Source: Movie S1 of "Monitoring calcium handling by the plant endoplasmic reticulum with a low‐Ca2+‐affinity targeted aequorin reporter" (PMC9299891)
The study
The authors build a luminescent calcium reporter (a low-affinity aequorin) meant for the endoplasmic reticulum (ER) of Arabidopsis thaliana, and use it to measure calcium in seedlings given different stimuli. To send the reporter to the ER they use fl2, a non-cleavable N-terminal signal peptide from an alpha-zein storage protein of the maize mutant floury2.

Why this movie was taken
It is part of the tests of the fl2 targeting sequence. Here fl2 is fused to the fluorescent protein YFP instead of aequorin, so green shows where the fusion protein is; it does not report calcium. The plant is a stable transformant (Col-0 background), and no stimulus is mentioned. The view is a single-panel confocal time-lapse of a cortical sector of a leaf epidermal cell, in one colour (YFP, green). There are 40 frames. The frame interval, total duration and scale are not stated, and no clock or scale bar is seen in the first and last frames.

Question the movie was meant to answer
How is the fl2-YFP signal distributed in the cell cortex, and does its pattern change or stay the same over time?

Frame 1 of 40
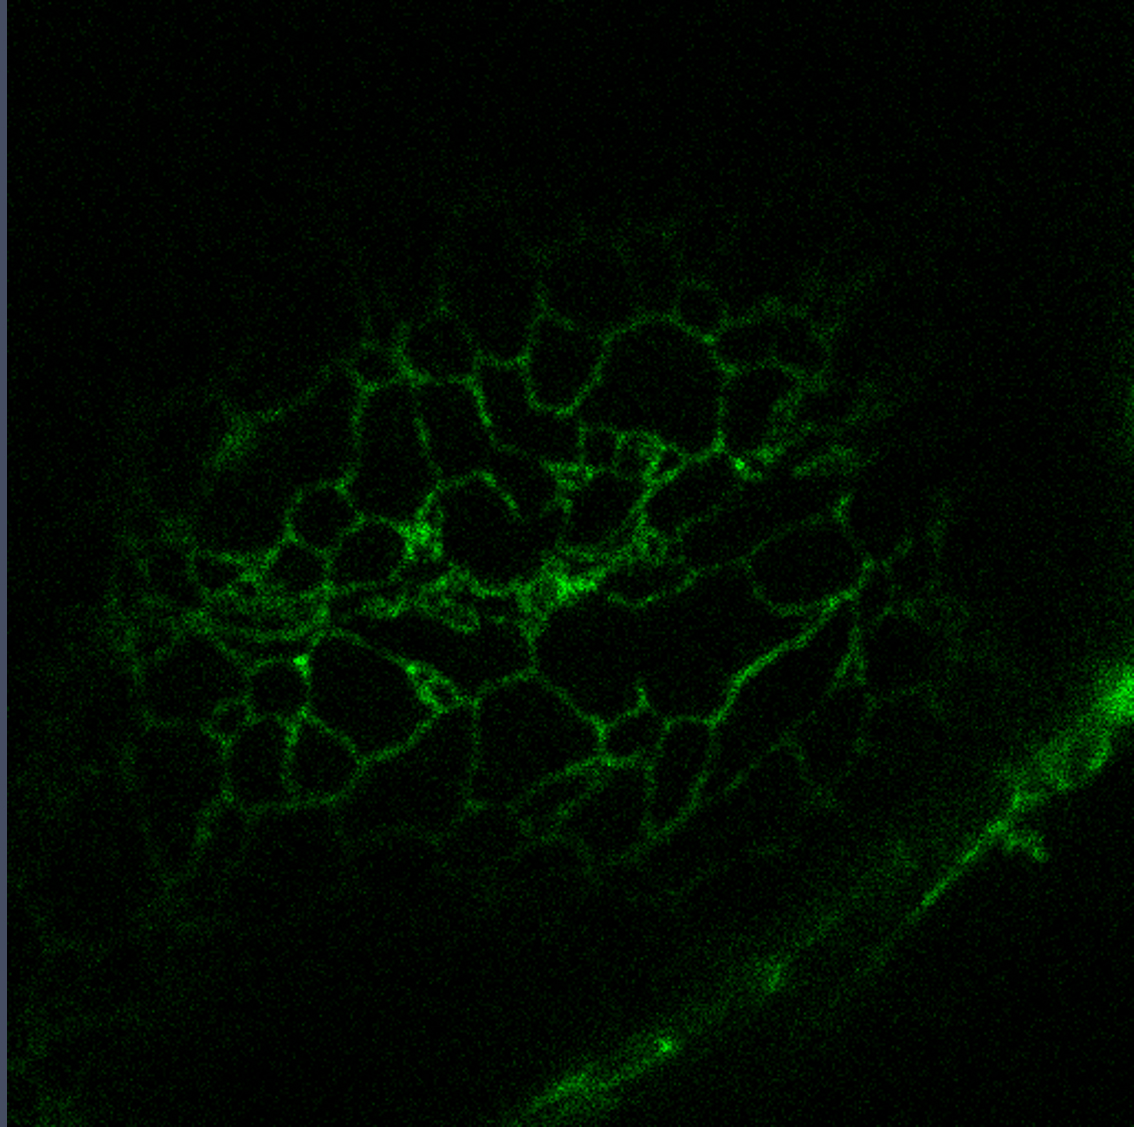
The fl2-YFP fusion marks the cortical ER of a leaf epidermal cell, the thin membrane network pressed between the plasma membrane and the large central vacuole. Its tubules meet mostly at three-way junctions and enclose polygons of unlabelled cytoplasm. Because the fl2 signal peptide is not cleaved, it probably stays in the ER membrane as an anchor and holds YFP on the lumenal side. The signal therefore reports where the fusion sits, not calcium.

In other plant cells, reticulons curve the tubules, RHD3-type GTPases fuse them at junctions, and myosin XI motors pull them along actin, so the network is continually rebuilt. The movie asks whether fl2-YFP stays in the ER as this happens, or collects in other structures such as protein bodies.

At this moment the ER is an open, mainly tubular network with meshes of very different sizes. A short tubule ends freely inside a polygon, which suggests growth, retraction or tethering; some others that seem to stop may continue too dimly to see. Across the middle, the membrane gathers into a denser band with small sheet-like patches, possibly along an actin bundle. The network fades at its margins, probably where the curved cortex leaves the focal plane. The labelled strip beyond it is probably peripheral ER along a cell edge. No large round aggregates are evident.

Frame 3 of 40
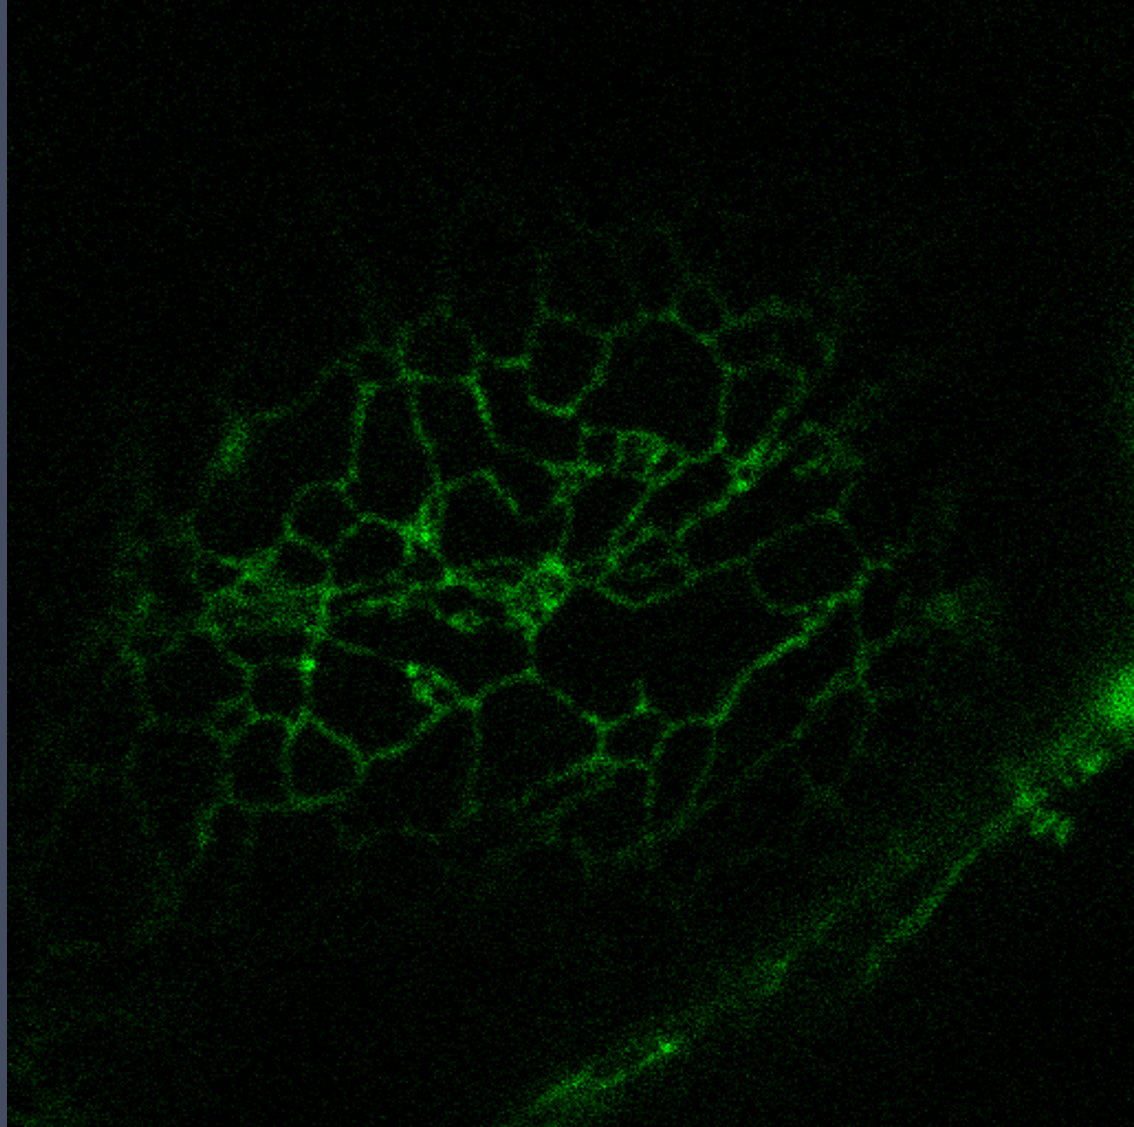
The cortical ER is remodelling locally while most of its framework holds. The central band has changed most: the thick membrane ridge in its middle has thinned into separate tubules diverging from a compact, ring-like node, while at one end of the band neighbouring strands have merged into a small meshed or sheet-like patch. Membrane is probably being pulled along actin by myosin, fitting the suggested bundle, though actin is not labelled here.

On the side nearer the labelled cell edge, a bright spot passes through a small ring and then lies on a nearly straight tubule that was not distinct before. Lower on that side, a strand now links to a neighbouring junction, consistent with tubule extension and fusion, although a shift into focus could also reveal it.

The large polygons persist. The short free-ended tubule hardly moves, so growth or retraction is less likely there; it may be tethered to the plasma membrane. The tubule that curves into the polygon beside the node seems to stop midway, but a thin, dim stretch carries it on to the neighbouring junction, so it is probably already joined. fl2-YFP stays in the network throughout.

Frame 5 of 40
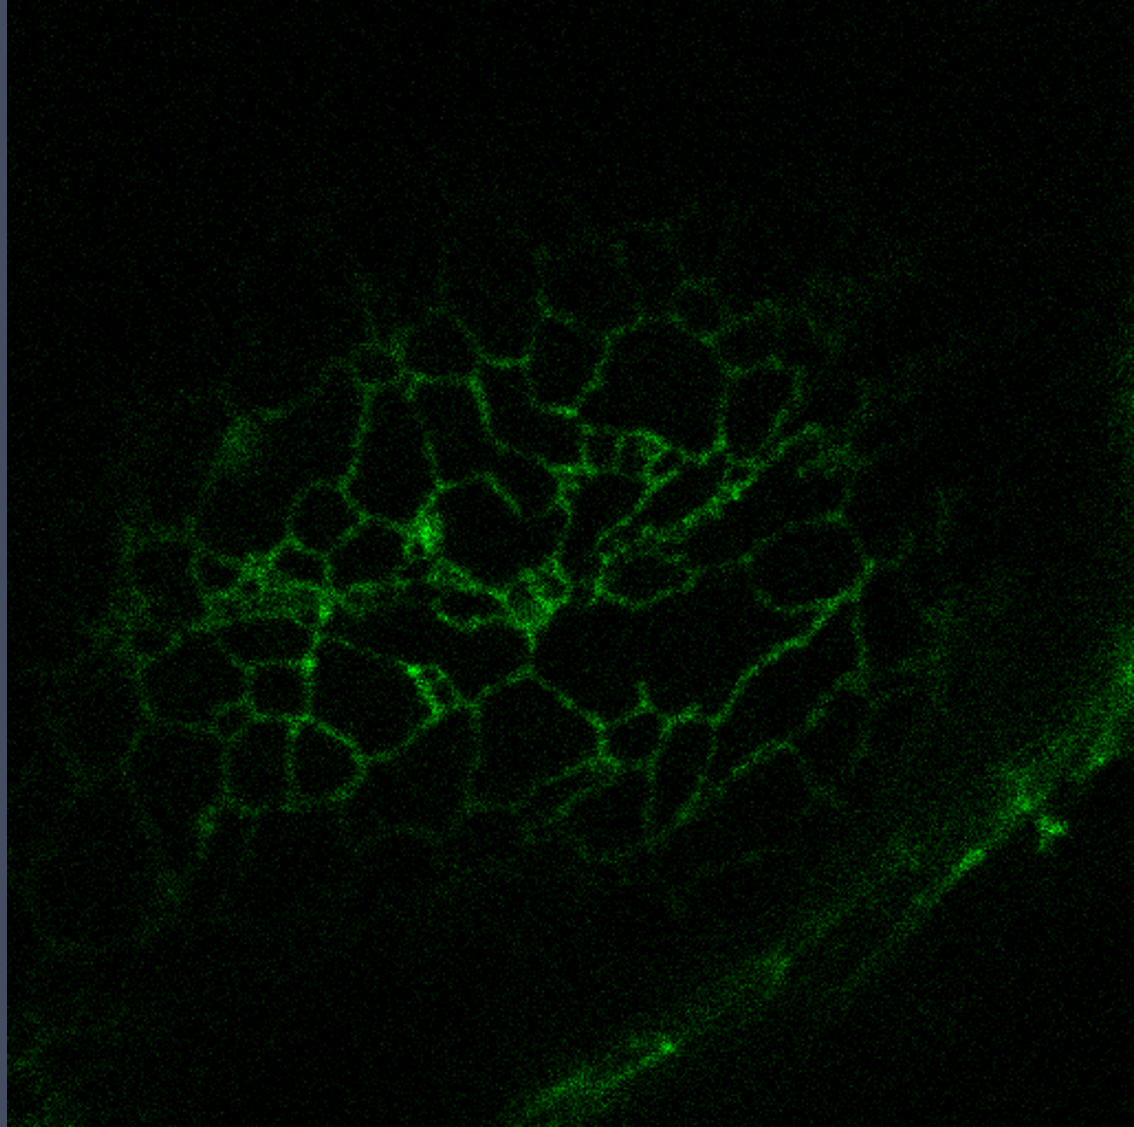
The ER is redistributing membrane along a largely persistent cortical framework. On a slanting tubule near the labelled cell edge, a thickened stretch starts beside the upper junction, then moves progressively along the tubule away from it, leaving a thinner segment behind. This looks like membrane and lumenal content being drawn along an existing track, probably by myosin on actin, rather than a new tubule forming.

In the central band, the ring-like node first spreads, then regathers as a small sheet-like patch, and its link to the neighbouring loop is no longer visible, through detachment or loss of focus. At the band's other end, the meshed patch narrows into a strip bordering a clearer polygon, consistent with sheet membrane converting to tubules.

The short free-ended tubule persists, which still fits tethering, and the thin link beside the node remains faintly visible. The large bright patch in the peripheral strip is gone, perhaps carried by streaming or out of focus. fl2-YFP still follows the network, without growing aggregates.

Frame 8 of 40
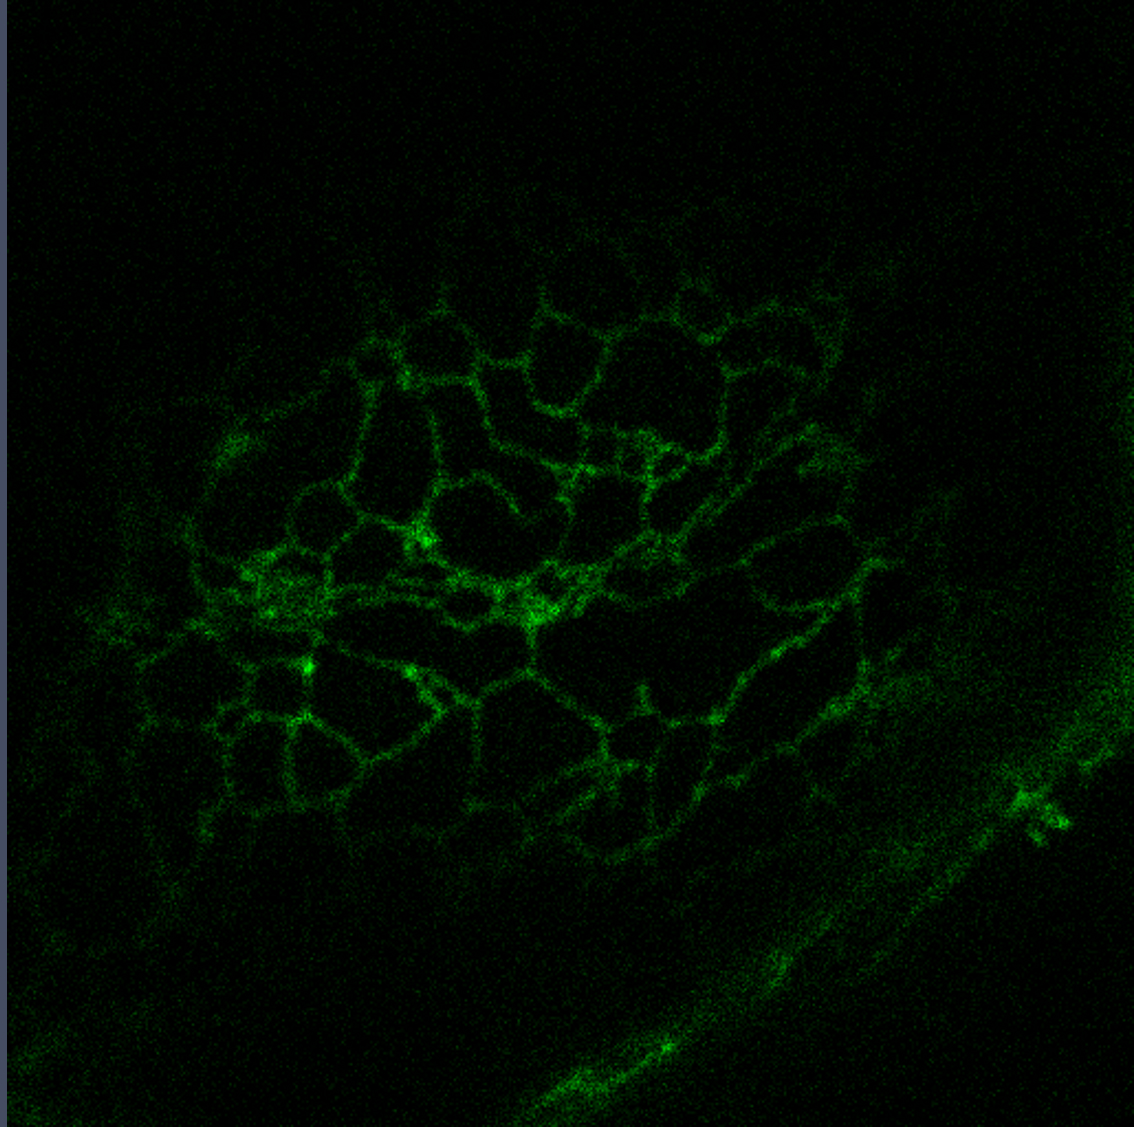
A mass of ER membrane is moving inward along the diagonal strand on the central band's labelled-edge side. It first gathers into a compact swelling, then travels toward the central node and spreads into a small patch, leaving thin, nearly parallel tubules behind. Such directed transport would fit myosin pulling ER along actin. The node meanwhile extends toward the neighbouring loop and, by now, a dense mesh joins them, so the earlier loss of that link was reversible or partly due to focus.

Beside this bridge, an oblique tubule has become steeper and its lower junction has shifted, making the adjacent polygon rounder. This suggests a junction sliding along the network, though detachment and rapid re-fusion could look similar. At the band's other end, the narrow strip broadens again into a sheet-like patch, so sheet-to-tubule conversion here runs both ways.

The short free-ended tubule and most outer polygons persist. fl2-YFP moves with the ER, and its dense patches still look like transient membrane gatherings rather than protein bodies.

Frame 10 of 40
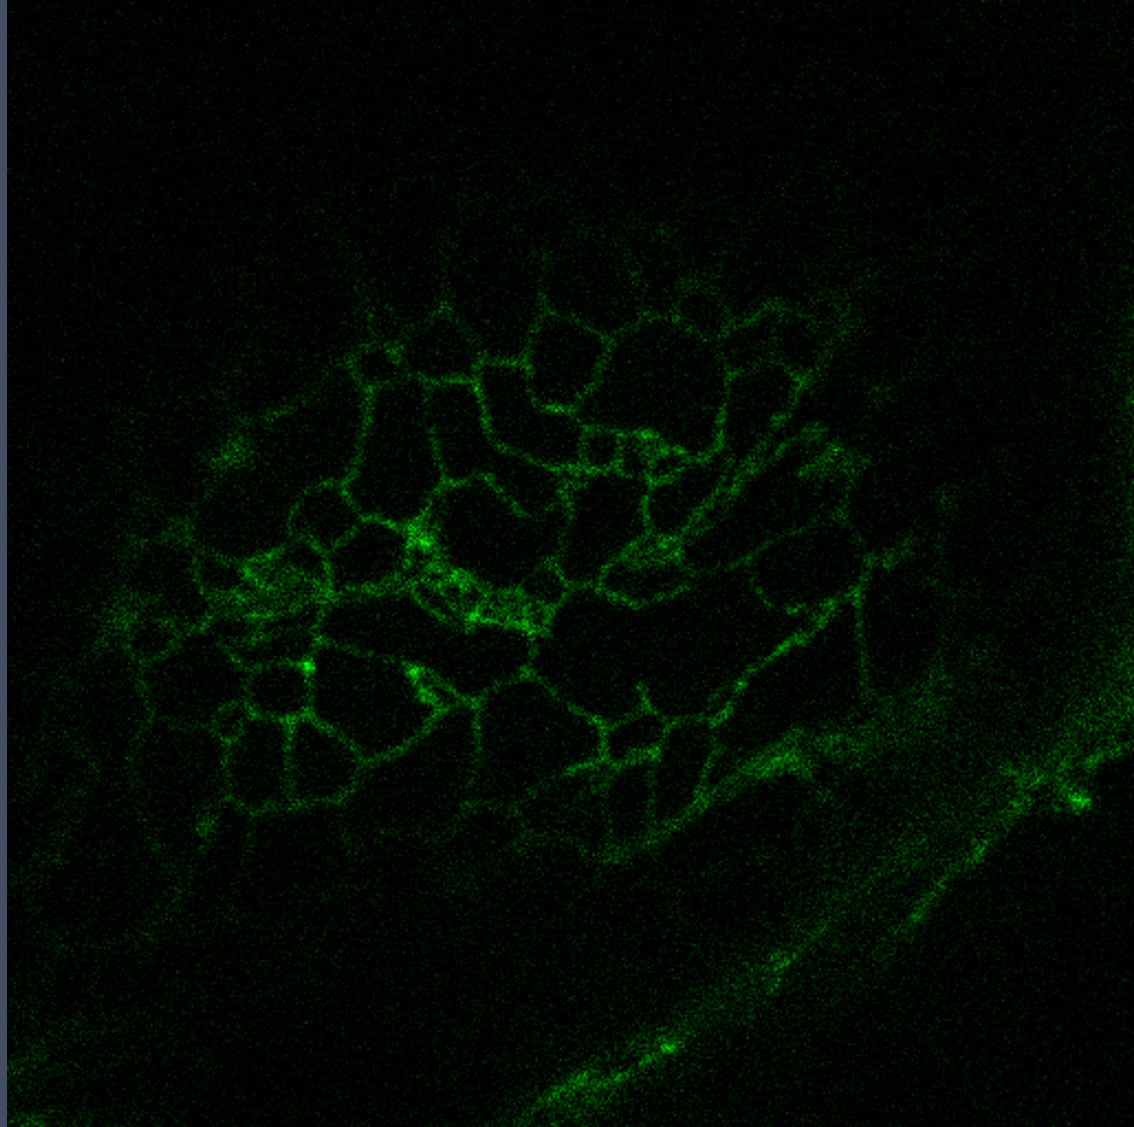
The central ER gathering is changing course: its membrane leaves the bridge to the neighbouring loop and collects on the opposite side. The dense bridge first thins to little more than a single tubule while a compact meshed patch remains at the node. By now a sheet-like meshwork fills the gap between the node and the next bright junction, where thin parallel tubules ran before. The bridge was therefore a temporary membrane reservoir, and the tubule connection outlasts it. The patch at the band's far end frays into strands along one side but stays sheet-like.

Elsewhere, the diagonal strand's straight link to an outer junction becomes clearer. It was already faintly visible, so membrane has probably filled an existing tubule, or the tubule has moved into focus, rather than a new one forming. Facing the labelled cell edge, a thin tubule gives way to a broad, diffuse stream with a denser patch, probably ER carried by streaming or a deeper strand entering focus.

The short free-ended tubule persists with only a slight tilt, so its base at least may be fixed. fl2-YFP remains in the ER.

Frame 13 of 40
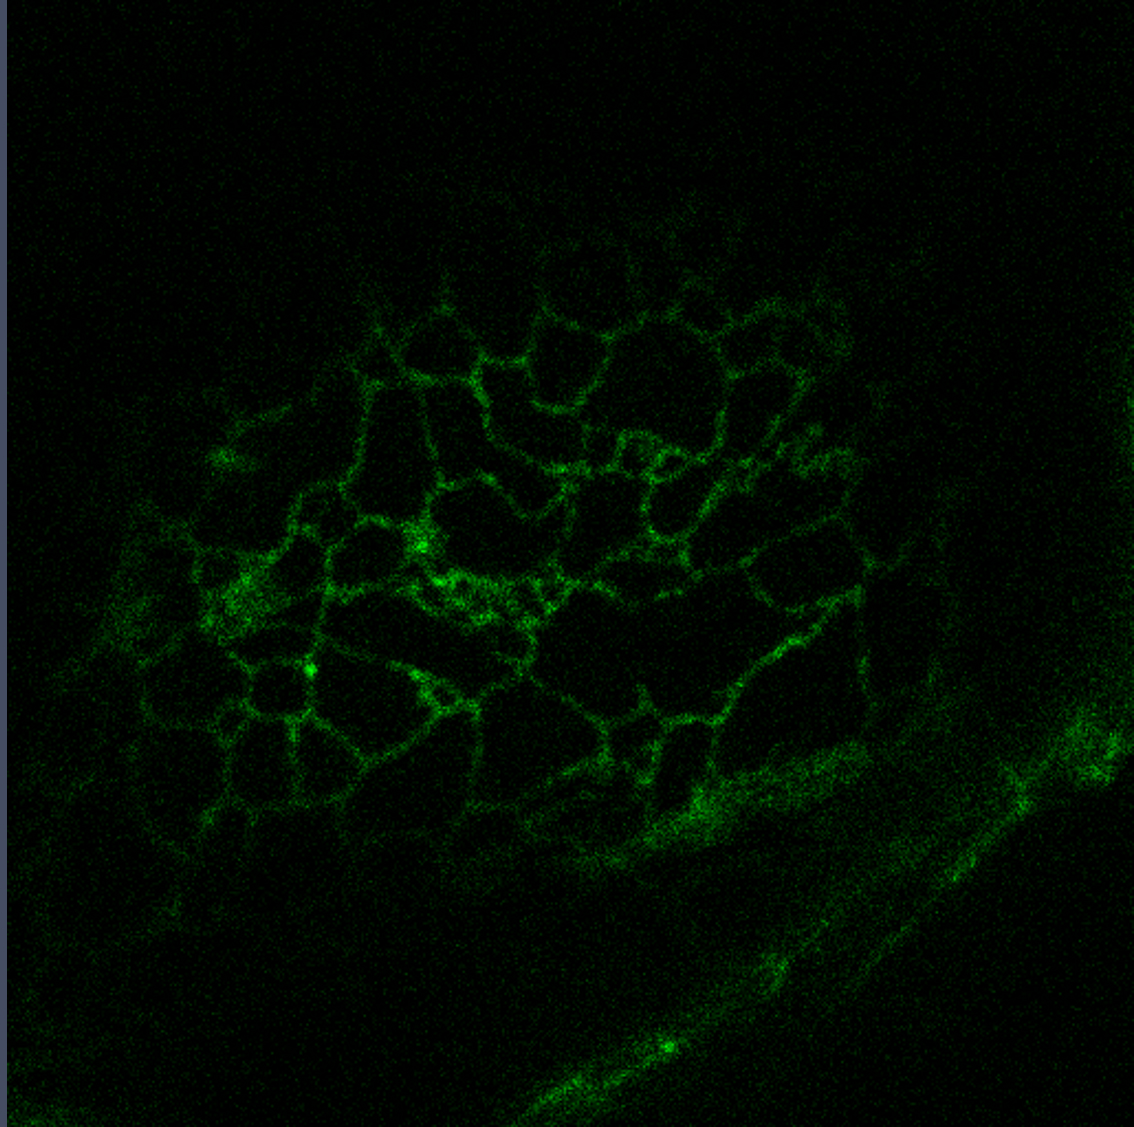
The cortical ER carries a dense mass along its edge-facing stream while it rewires the diagonal strand. In the diffuse stream, the dense patch advances stepwise along its axis, favouring streaming ER over mere refocusing.

Along the diagonal strand, the swelling disperses and the long parallel tubules break up. A rounded polygon remains at the inner end and kinked segments at the outer, as if pulling tension had been released. The small loop below it also appears to open, though focus could contribute.

The band's far patch slides outward, away from the node, and leaves a clear polygon behind it, so this sheet moves as a body as well as fraying and reforming. Small meshes show in the central meshwork.

The thin link from the tubule beside the node to the neighbouring junction brightens and now divides the polygon plainly. Since it was already faintly there, membrane or lumenal content has probably filled it; no new fusion is needed. The short free-ended tubule toward the labelled edge persists. fl2-YFP stays in these changing ER forms, with no lasting round bodies.

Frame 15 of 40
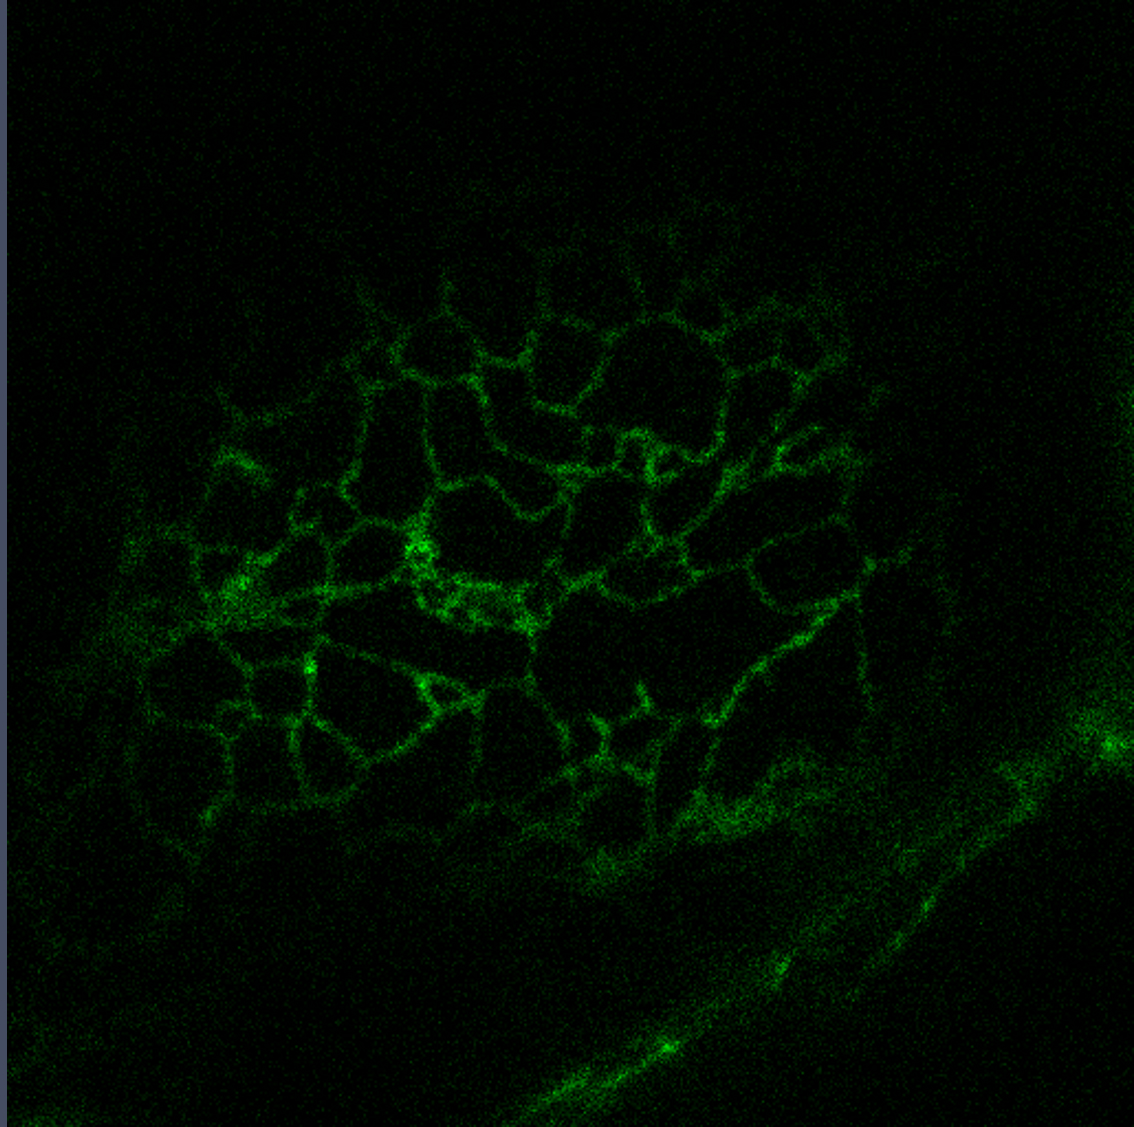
The ER slides one of its junctions and leaves a new free end. The tubule running from the central patch toward the labelled edge first steepens, then joins the strand below its old junction, so the old junction is left as a short bare stub. Its attachment may have slid along the strand or detached and quickly re-fused; in tobacco leaf cells, sliding of such mobile junctions depends on actin (PMC5216105). The link from this small polygon to the long tubule beside it thins almost to a gap. Free ends can therefore come from rearranged junctions, not only from growth or retraction.

The thin tubule beside the node is now brighter along its whole length, so its two sides clearly form one continuous tubule. A tiny loop at the central patch's edge collapses into a single tubule. The rounded polygon on the diagonal strand becomes pointed and its side straightens, probably as pulling resumes. The loop below is closed again, so its opening was brief or due to focus.

The diffuse stream breaks into a patch with a hooked arm, and the band's far patch shrinks to a compact spot with strands. fl2-YFP still follows the ER.

